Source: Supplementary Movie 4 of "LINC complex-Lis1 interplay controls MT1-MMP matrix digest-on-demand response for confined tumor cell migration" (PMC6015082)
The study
The authors film human cancer cells in 3D type I collagen gels of different pore size and change lamin A (LMNA) levels, already known to affect nuclear stiffness, or links between nucleus and cytoskeleton. They ask how these affect MT1-MMP, a membrane protease that cuts collagen and is stored in intracellular endosomes.

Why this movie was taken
It is the lamin A knockdown condition. MDA-MB-231 breast carcinoma cells treated with siRNA against LMNA are embedded in collagen polymerized at 37°C (small pores). Green is H2B-GFP (nucleus), red is MT1-MMP-mCherry (MT1-MMP-positive endosomes) and blue is labelled collagen I. Single panel, live spinning-disk confocal; medium contained HGF. One image every 5 min; the printed clock (h:min) runs from 00:00 to 06:15. Scale bar 10 µm.

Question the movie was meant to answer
In a lamin A-depleted cell in small-pore collagen, where are the MT1-MMP endosomes relative to the nucleus and any direction of its movement, and does this change over time?

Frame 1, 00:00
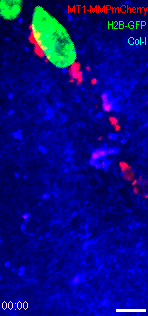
This breast carcinoma cell must move its nucleus, its bulkiest and stiffest organelle, through collagen whose pores are narrower than the nucleus. In other work on such cells, MT1-MMP endosomes travel along microtubules and deliver the protease to the plasma membrane, where it cleaves collagen and widens the path [PMC9355896]. Confined cells often gather these endosomes in front of the nucleus, probably through linker proteins and motors tying the nucleus to the cytoskeleton. Lamin A forms much of the nuclear lamina and resists deformation, so depleting it tests whether a softer nucleus still evokes this polarised delivery; the knockdown itself cannot be verified from the image.

At the start, the H2B-marked nucleus is a smooth, elongated oval, roughly 23 by 11 µm, with no constriction. MT1-MMP forms a dense cluster along one flank and another just beyond one tip. Further compartments are strung out for about 50 µm along the nuclear long axis, probably inside a long, thin protrusion, although the plasma membrane is unlabelled and some could belong to a neighbour. Some MT1-MMP signal coincides with bright collagen along this line, compatible with surface contact or internalised matrix. A second nucleus lies nearby. The tip cluster will count as "ahead" only if the nucleus moves that way.

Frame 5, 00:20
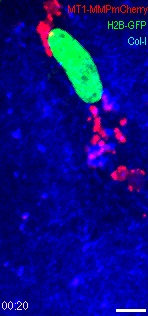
The nucleus is now moving toward the tip that had the MT1-MMP cluster, so those endosomes are ahead of it. Its centre advances about 12 µm, slowly until about 00:09 and then faster. The front tip outpaces the rear, and the nucleus lengthens from about 23 to 28 µm while its width stays near 11 µm. It is probably being pulled from the front or squeezed into a narrow path, though no local constriction shows.

Before the nucleus speeds up, the anterior cluster spreads into a string, which by 00:20 reaches bright collagen 15–20 µm ahead. This fits motor transport toward the leading surface, but cleavage is not shown directly. By 00:15 that collagen patch has shifted a little over 1 µm toward the cell, as traction from a protrusion would do; the collagen image is renewed only about every 20 minutes, so its timing is coarse.

The flank cluster stays nearly in place as the nucleus slides past it, ending beside the rear, where more MT1-MMP has appeared. The protease pool is therefore split between front and back, and polarity toward the front has become partial.

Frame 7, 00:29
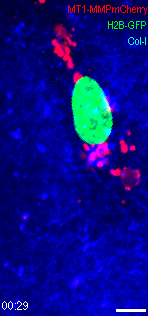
The nucleus's rear now catches up with its front, so it shortens and rounds as it reaches the MT1-MMP and collagen cluster ahead. Its centre moves about 10 µm by 00:24 but only about 6 µm in the next five minutes, and the front slows more than the rear. Its length falls from about 28 to 23 µm while its width grows from about 10 to 13 µm. Stretch is probably being released, or the nucleus is being pushed from behind against resisting matrix; its tilt could also have changed.

Anterior MT1-MMP compartments become packed between the nuclear tip and the bright collagen, and overlap it more. This would suit local cleavage or uptake, but the collagen image is not renewed between 00:15 and 00:35, so whether the matrix yields cannot be judged here. The nucleus also slides alongside a second collagen and MT1-MMP patch, which now overlaps its flank.

The trailing pool also moves forward, but more slowly than the nucleus, and draws out into a string with one clump still at the nuclear rear. MT1-MMP therefore remains divided between front and back.

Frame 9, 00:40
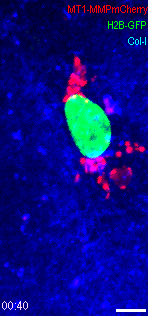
The nucleus is stalling against the collagen and MT1-MMP cluster ahead while the rear of the cell catches up. Its centre advances about 4 µm by 00:35 but only 1–2 µm in the next five minutes, with little further change in length or width. The cluster flattens against the leading tip and partly overlaps it, and by 00:35 its collagen lies 1.5–2 µm farther forward than at 00:15. The nucleus and the cytoplasm around it are therefore probably pushing or dragging the matrix; no cleared gap is visible.

Trailing MT1-MMP, which had lagged, now travels roughly twice as far as the nucleus. Its string shortens, lines up and caps the nuclear rear, probably as the cell retracts its tail, perhaps by actomyosin contraction.

Ahead, compartments spread into separate strings, one pointing forward and another sideways, suggesting that the cell is probing several routes. The flank collagen patch, itself displaced forward by about 1 µm, separates from the nucleus. MT1-MMP therefore still occupies both poles, with the rear pool now closer rather than lost.

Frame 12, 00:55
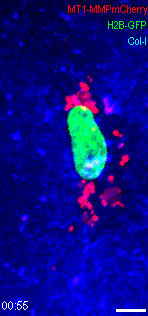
The nucleus is moving again, so the stall was only a pause. Its front advances steadily, about 7 µm in 15 minutes, while its rear gains about 4 µm and slows. It therefore lengthens from about 22 to 25 µm, narrows and becomes pear-shaped, as expected if a compliant nucleus is pulled forward or its rear is squeezed.

The nuclear front passes the bright collagen patch, which now overlaps the nucleus. By 00:55 the patch lies a further 1.5 µm forward, about 3 µm in all since 00:15, while distant matrix hardly moves. The nucleus therefore probably slides above or below it while dragging or pushing it along; the patch neither clears nor visibly shrinks.

MT1-MMP compartments leave this patch and re-form a string reaching about 15 µm ahead of the nucleus. The sideways string breaks into scattered clumps beside the nuclear flank, suggesting that the cell now favours the forward route.

The rear pool still advances faster than the nuclear rear, compacting from a string into a broad cap, consistent with continued tail retraction. MT1-MMP thus remains at both poles, extending further in front.

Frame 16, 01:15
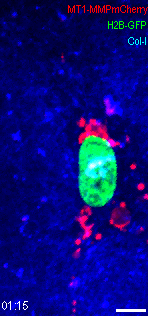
The nucleus now travels as a unit through the gel rather than being stretched. Its front and rear each advance about 9–10 µm in 20 minutes, fastest up to 01:04 and slowing afterwards. It loses its pear shape, shortening slightly and widening from about 12 to 14 µm, probably as strain from the earlier pull relaxes. The bright collagen patch, displaced no farther forward, moves from the nuclear front to mid-nucleus in projection, which supports passage above or below it.

The anterior MT1-MMP string keeps pace, still reaching about 15–17 µm ahead, with small compartments well beyond it. Continued transport toward the leading surface probably renews this pool, although proteolysis is not shown. A round, dim body with MT1-MMP at its rim, perhaps a large vacuole, also moves forward beside the front.

The rear pool no longer gains much on the nucleus and follows as a tight cap. The flank collagen patch now left behind keeps the MT1-MMP-positive signal it already carried at the start, so that signal is not simply a residue of this passage. Both poles therefore remain occupied during sustained movement.

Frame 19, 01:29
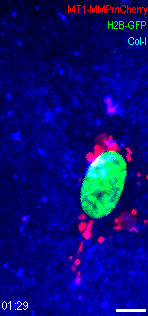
The nucleus slows, then lurches forward from the rear, as if the cell's tail has been held and then let go. Until 01:24 both nuclear ends advance only about 1.5–2 µm, and the back edge of the trailing MT1-MMP cap hardly moves. In the next five minutes the cap jumps about 5 µm and the nuclear rear about 3 µm, against about 2 µm at the front. Adhesion release or rear actomyosin contraction could do this; neither is labelled.

The nucleus also tilts by roughly 15–20°, its rear swinging sideways while its front stays in line with the anterior MT1-MMP string. The passed collagen patch, last imaged at 01:15, lies under the nuclear rear flank against the trailing cap, so uneven resistance there may cause the turn.

Ahead, the string thins and lengthens from about 16 to 21 µm beyond the nucleus, reaching a small collagen clump. Transport toward the front therefore appears to continue while the nucleus slows, with substantial MT1-MMP still behind.

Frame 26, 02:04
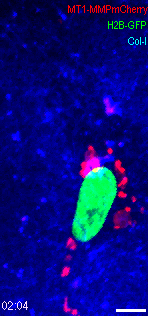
The nucleus keeps moving, but more slowly, and is now stretched because its rear becomes held back. Its rear leads slightly at first, then advances less than 1 µm after 01:49–01:55 while the front gains several more. Over 35 minutes the front covers about 8 µm and the rear about 5, and the nucleus becomes longer (about 23 to 26 µm), narrower and tapered toward its front. Forward pull on a compliant nucleus, or entry into a tighter path, could do this. Its tilt deepens until about 01:40–01:49, then largely recovers.

The old collagen patch persists as the nucleus slides mostly off it, and MT1-MMP now overlaps it strongly behind the nucleus, which may be adhesion, uptake or cleavage. The trailing pool lags there, then compacts by 02:00. Other compartments gather along one rear flank.

Ahead, the string breaks into sparse clumps reaching at least 20 µm, passing a collagen clump that remains. Delivery forward probably continues, but most visible MT1-MMP now lies behind or beside the nucleus.

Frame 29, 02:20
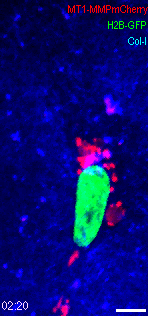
The nucleus has nearly stopped and is stretched, its front creeping on while its rear appears to be held. Its front gains about 1.5 µm by 02:09 and then holds, while its rear slips back 1–2 µm between 02:09 and 02:15. It lengthens from about 26 to 27–28 µm, narrows slightly and loses about half its remaining tilt as the rear swings into line. The old collagen patch, still overlapping the nuclear rear, lies about 1 µm farther back at 02:15 than at 01:55, and the round MT1-MMP-rimmed body beside the nucleus also drifts about 1 µm backward. Matrix, nuclear rear and nearby cytoplasm therefore shift together, as expected if they are mechanically linked and some forward strain has been released. The patch is a likely anchor and remains uncleared.

Flank MT1-MMP compartments thin out while those behind the nucleus spread into a broad fan around this patch, perhaps through rearward transport. Ahead, the nearest clump leaves the nuclear tip, and a second apparently joins a growing cluster nearly 20 µm ahead, fitting motor-driven delivery. Forward transport thus continues during the stall, but the rear pool dominates.

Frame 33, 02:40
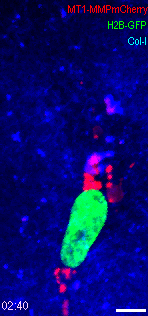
The nucleus advances steadily until 02:35, then halts, probably because its hold at the rear has loosened. Its front gains about 7 µm and its rear about 8, with the rear slightly faster at first, so the nucleus barely shortens and stays tapered. Its front swings toward the anterior MT1-MMP string, deepening the tilt to about 20°, as if pulled along that route.

The rear MT1-MMP fan detaches from most of the old collagen patch and follows, pressing against the nuclear rear by 02:29 and then compacting. This fits tail retraction; the patch stays put and uncleared, with some MT1-MMP still on it.

Ahead, scattered clumps become a string and then gather immediately in front of the nuclear tip, so the anterior pool is partly replenished, probably by transport along microtubules. Both poles are occupied, but about three-quarters of the visible MT1-MMP lies behind.

The MT1-MMP-rimmed round body moves about 7 µm rearward while the nucleus advances, so it can travel independently of the nucleus.

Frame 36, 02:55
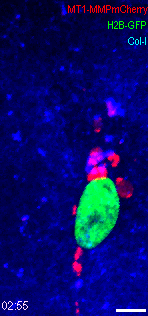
The nucleus reverses, drawn back toward the collagen patch it has already passed. Its centre moves about 6 µm back and to one side. The onward end, which had led so far, retracts about 7 µm, while the end nearest the patch retreats only about 4 µm. The nucleus therefore shortens from about 27 to 25 µm and widens from about 12 to 14 µm. Loss of grip on the onward side with elastic recoil, or a stronger pull from the old rear, could do this; no sharp constriction appears.

Most MT1-MMP already lay on this side, trailing the nucleus. It is now ahead because the nucleus turned back, without having repolarised. Its compartments become sandwiched between the nuclear end and the collagen patch, overlapping both, while a side string gathers beside the collagen's lateral arm. This places protease where the nucleus is about to meet matrix, but the patch remains, so clearance is not shown.

On the onward side, clumps line up into a narrow string that follows the nucleus and shortens by 02:55, consistent with a thin retracting protrusion. The round MT1-MMP-rimmed body drifts about 1 µm back with the nucleus.

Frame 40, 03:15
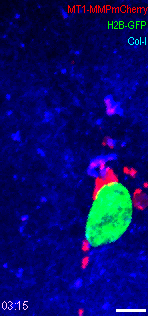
The reversed nucleus stops short of the old collagen patch, now seen as a hook, and swings sideways. By 03:05 its hook-side end slips back about 2 µm while moving laterally; the onward end lags, then swings after it by 03:15. The centre ends about 4 µm to the side with almost no net progress along the path. The MT1-MMP-rimmed body and the side string shift 5–6 µm the same way, and at 03:15 the hook itself lies about 1–1.5 µm nearer the nucleus and toward that side. This part of the cell is therefore probably relocating together and pulling matrix with it.

MT1-MMP compartments withdraw from much of the hook into a dense cap on the hook-side nuclear end, spreading along the shoulder opposite the swing. A flank compartment travels about 5 µm toward the hook in five minutes and appears to join the cap, consistent with motor transport. Clearance of the hook remains unshown.

A dim compartment beyond the hook draws back toward the nucleus. On the onward side, the string thins and one clump appears to travel outward. About four-fifths of the visible MT1-MMP now lies on the hook side.

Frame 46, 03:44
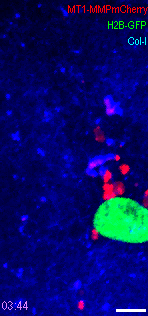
The nucleus turns almost broadside to its path, so the sideways swing has become a reorientation. Its onward end, the original leading tip, swings toward the side the nucleus had been shifting to, and the nucleus rounds to about 21 by 16 µm by 03:35–03:40. Roughly half of the ~90° turn comes in the last five minutes. Chromatin-poor regions travel round with the outline by a similar angle, supporting real rotation rather than reshaping alone. Unequal motor pulling or one-sided contraction could drive this.

The hook-side MT1-MMP does not rotate with it. Its shoulder extension disappears, while the main cluster stays near the collagen hook, drawn out between it and the nuclear flank, with a round dim compartment alongside. These endosomes probably remain organised by the old cytoskeletal axis. The hook persists.

On the onward side, one compartment recedes about 14 µm outward, while another stays near the nucleus. The original leading end of the nucleus now points sideways and extends out of view, so which end will lead next is unclear.

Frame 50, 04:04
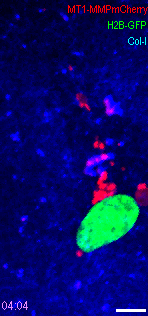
The nucleus swings on past broadside, settling with its long axis about 50° to the old path but making no progress along it. The turn continues in the same sense, fastest from 03:49 to 03:55, as the nucleus shifts about 5 µm back toward its original track. It lengthens and narrows to about 24 by 14 µm, its tapered end pointing in the original, onward direction. A small MT1-MMP compartment stays just beyond that tip throughout, perhaps marking pull through the cytoskeleton. Chromatin-poor regions turn less than the outline, so reshaping or out-of-plane tilt probably contributes.

MT1-MMP stays concentrated on the hook side. The main cluster gathers, then draws out to the collagen hook while hugging the nuclear flank. A dim compartment beyond the hook moves steadily about 13 µm outward, briefly trailed by a string of others, while a smaller one appears to travel back inward. This suggests two-way motor traffic in a persisting hook-side protrusion. The hook remains, and the distant compartment on the onward side fades from view, leaving nearly all visible MT1-MMP on the hook side of a stalled nucleus.

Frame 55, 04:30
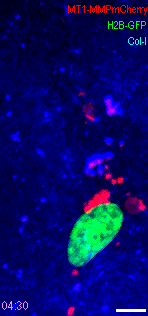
The nucleus sets off again in its original direction, away from the collagen hook, with its tapered end leading. That tip first advances about 2.5 µm by 04:20 while the broad end holds, slightly stretching and narrowing the nucleus; the broad end then follows by about 3 µm as the tip continues. This sequence suggests pulling from the onward side rather than pushing from the hook side. The nucleus also turns another 10–15° toward its old axis. The collagen hook barely moves and is not cleared.

Other compartments retreat from the hook too. The main MT1-MMP cluster leaves it and flattens against the nuclear flank, others pass it toward the nucleus, and after 04:20 the distant dim compartment drifts inward about 3 µm. The round body moves the same way, so the hook-side protrusion is probably retracting, although inward motor transport could contribute.

One small compartment keeps just beyond the leading tip, and another appears farther onward by 04:24. About nine-tenths of the visible MT1-MMP now trails the nucleus, so the endosomes have not repolarised to its new direction.

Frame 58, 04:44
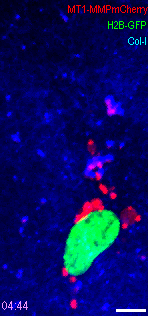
The nucleus continues onward in the same tip-first way, with a first hint that MT1-MMP is being redirected ahead of it. It pauses until 04:35, then the tapered end advances about 1.5 µm while the broad end barely moves; by 04:44 both gain about 1.5–2 µm. A shallow indentation forms on one flank behind the tip, suggesting entry into a narrower path or focused pulling on a compliant nucleus.

One MT1-MMP compartment appears beside the opposite flank at 04:40 and, if it is the one at the leading tip five minutes later, covers about 11 µm, fitting microtubule transport. It joins the small compartment there, with another farther along the route.

The main cluster still trails on the broad end. Behind it, the distant dim compartment runs about 12 µm inward to the collagen hook, far outpacing the nucleus, and other compartments pass the hook in the same direction; the hook is not cleared. The hook-side protrusion is probably retracting, aided by inward transport; repolarisation has barely begun.

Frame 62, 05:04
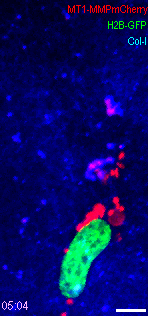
The nucleus is now drawn further along its original direction and clearly deformed. Its tapered end holds until 04:50, then advances about 7 µm, while the broad end follows by only about 3 µm. The nucleus lengthens from roughly 25 to 28 µm, narrows, and the flank indentation deepens into a bend. Pulling at the tip and lateral confinement both fit; lower lamin A would be expected to ease this bending. The tip slides over or under a collagen clump that had lain just ahead, without visibly clearing it.

Two small MT1-MMP groups keep pace just beyond the tip. From 04:55 another compartment leaves the main cluster's edge and runs about 7 µm along the flank toward the tip, fitting redirected transport. Repolarisation remains slight, because the main cluster still trails.

Behind, the collagen hook at 04:55 lies about 1 µm nearer the nucleus than at 04:15, so the trailing cytoplasm probably still grips and pulls it. Some compartments gather at the round body, but after 04:55 others move outward past the hook, so the hook-side protrusion is not simply retracting and still carries two-way traffic.

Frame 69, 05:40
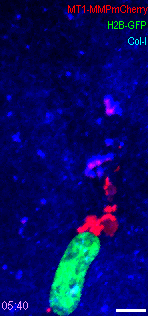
The nucleus is caught in a brief tug-of-war, which the onward pull wins. The leading tip gains about 2.5 µm by 05:10, stretching the nucleus from about 28 to 31 µm. By 05:30 the tip has slipped back about 2 µm and the nucleus has recoiled in length. The round body meanwhile shifts 4–5 µm toward the hook by 05:20, and at 05:15 the hook itself has sprung back about 1 µm away from the nucleus, suggesting that the hook-side protrusion changes its pull or loses grip. Both nuclear ends then move onward together by about 4–6 µm, accelerating to 05:40, as the tip widens and the bend eases; the round body follows.

One flank MT1-MMP compartment steadily travels about 20 µm to the leading tip, far outpacing the nucleus and supporting redirected transport. Repolarisation nevertheless stays slight in view: the main cluster still caps the trailing end and gathers against the round body. Any protease farther ahead is out of view.

Around the uncleared hook, compartments move outward and back until about 05:30, then thin out as others collect nearer the nucleus, consistent with renewed retraction.

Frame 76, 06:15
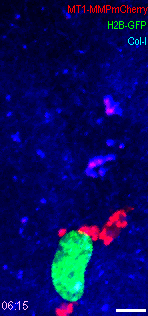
The nucleus first moves on, then recoils toward the hook, so the onward pull has not lasted. The trailing end moves about 4 µm onward until 06:05, then returns about 4 µm by 06:15, while the leading tip comes back into view and withdraws at least as far. The nucleus ends shorter and wider than at 05:40, about 24 by 13 µm, with a bent flank. Its tilt had eased to about 10° by 06:00, before this recoil. Release of an anchor on the onward side, or a pull from the hook side, could drive it.

A sizeable MT1-MMP cluster enters view with the retreating tip, so part of the pool ahead had been hidden beyond the field and repolarisation may have been underestimated.

On the other side, compartments withdraw from the hook by about 8 µm and gather at the round body, then form an oblique string. The hook-side protrusion has probably retracted or been redirected; the hook remains uncleared. The main cluster barely moves as the nucleus returns and overlaps it. MT1-MMP thus occupies both poles, its larger visible share ahead only because the nucleus turned back.

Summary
MT1-MMP endosomes move in both directions around a nucleus that advances, stretches, turns and recoils within the gel. From 00:00 to 01:15 the nucleus travelled about 46 µm, at first toward a tip already carrying MT1-MMP, then with endosomes at both poles. It continued more slowly until 02:35, lengthening when its rear seemed held, without a sharp constriction. Between 02:40 and 02:55 it reversed toward a collagen hook it had already passed, then stalled and turned through more than 90° by 04:04. From 04:15 it resumed its original direction, bending around 05:04, and recoiled after 06:05. Net displacement was about 76 µm. Adhesion, competing protrusions and actomyosin probably drove this, though none was labelled.

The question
Partly answered. MT1-MMP endosomes do not stay in front of the nucleus. Their visible centre of mass lies 10–15 µm ahead until about 00:20, but within about 2 µm of the nuclear centre from 00:29 to 01:44, during sustained advance, and 8 µm behind by 02:29. The larger visible pool then stays on the hook side whichever way the nucleus moves: ahead during the 02:40–02:55 reversal, behind from 04:15 to about 06:05, ahead in the final recoil. In the authors' untreated small-pore movie, the pool stays about 7–12 µm ahead through four hours of advance. After that cell reverses, its pool also trails for about 1.5 h before relocating. The clearest difference is therefore the loss of polarity during steady advance, which fits lamin A loss. One cell per condition, no knockdown readout and a partly hidden pool limit the inference.

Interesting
The nucleus turned about 90° between 03:15 and 03:44, with chromatin landmarks turning similarly, while the main MT1-MMP cluster kept its place. Nuclear orientation may be loosely coupled to the endosome-bearing cytoskeleton. Volumetric imaging of chromatin and microtubules, with nesprin or dynein perturbation, would test this.

The collagen hook persisted to 06:15 despite repeated MT1-MMP contact, but it was not passive. It shifted about 1 µm toward the approaching cell, then about 3 µm forward as the nucleus passed, and later back and forth by about 1 µm as the nucleus slipped, swung and stretched. The cell may be deforming matrix more than removing it here. Collagen was renewed only every 20 minutes and in one plane; faster z-stacks, cleaved-collagen staining and protease inhibition would distinguish these.

A round body with MT1-MMP at its rim, about 7 µm across, moved both ways beside the nucleus, and compartments gathered there (clearest by 06:15). It may be a macropinosome or large late endosome; growth factors induce macropinocytosis in other cells [PMC4689489]. Its identity is speculative. Dextran uptake and LAMP1 or Rab7 labelling would test it.

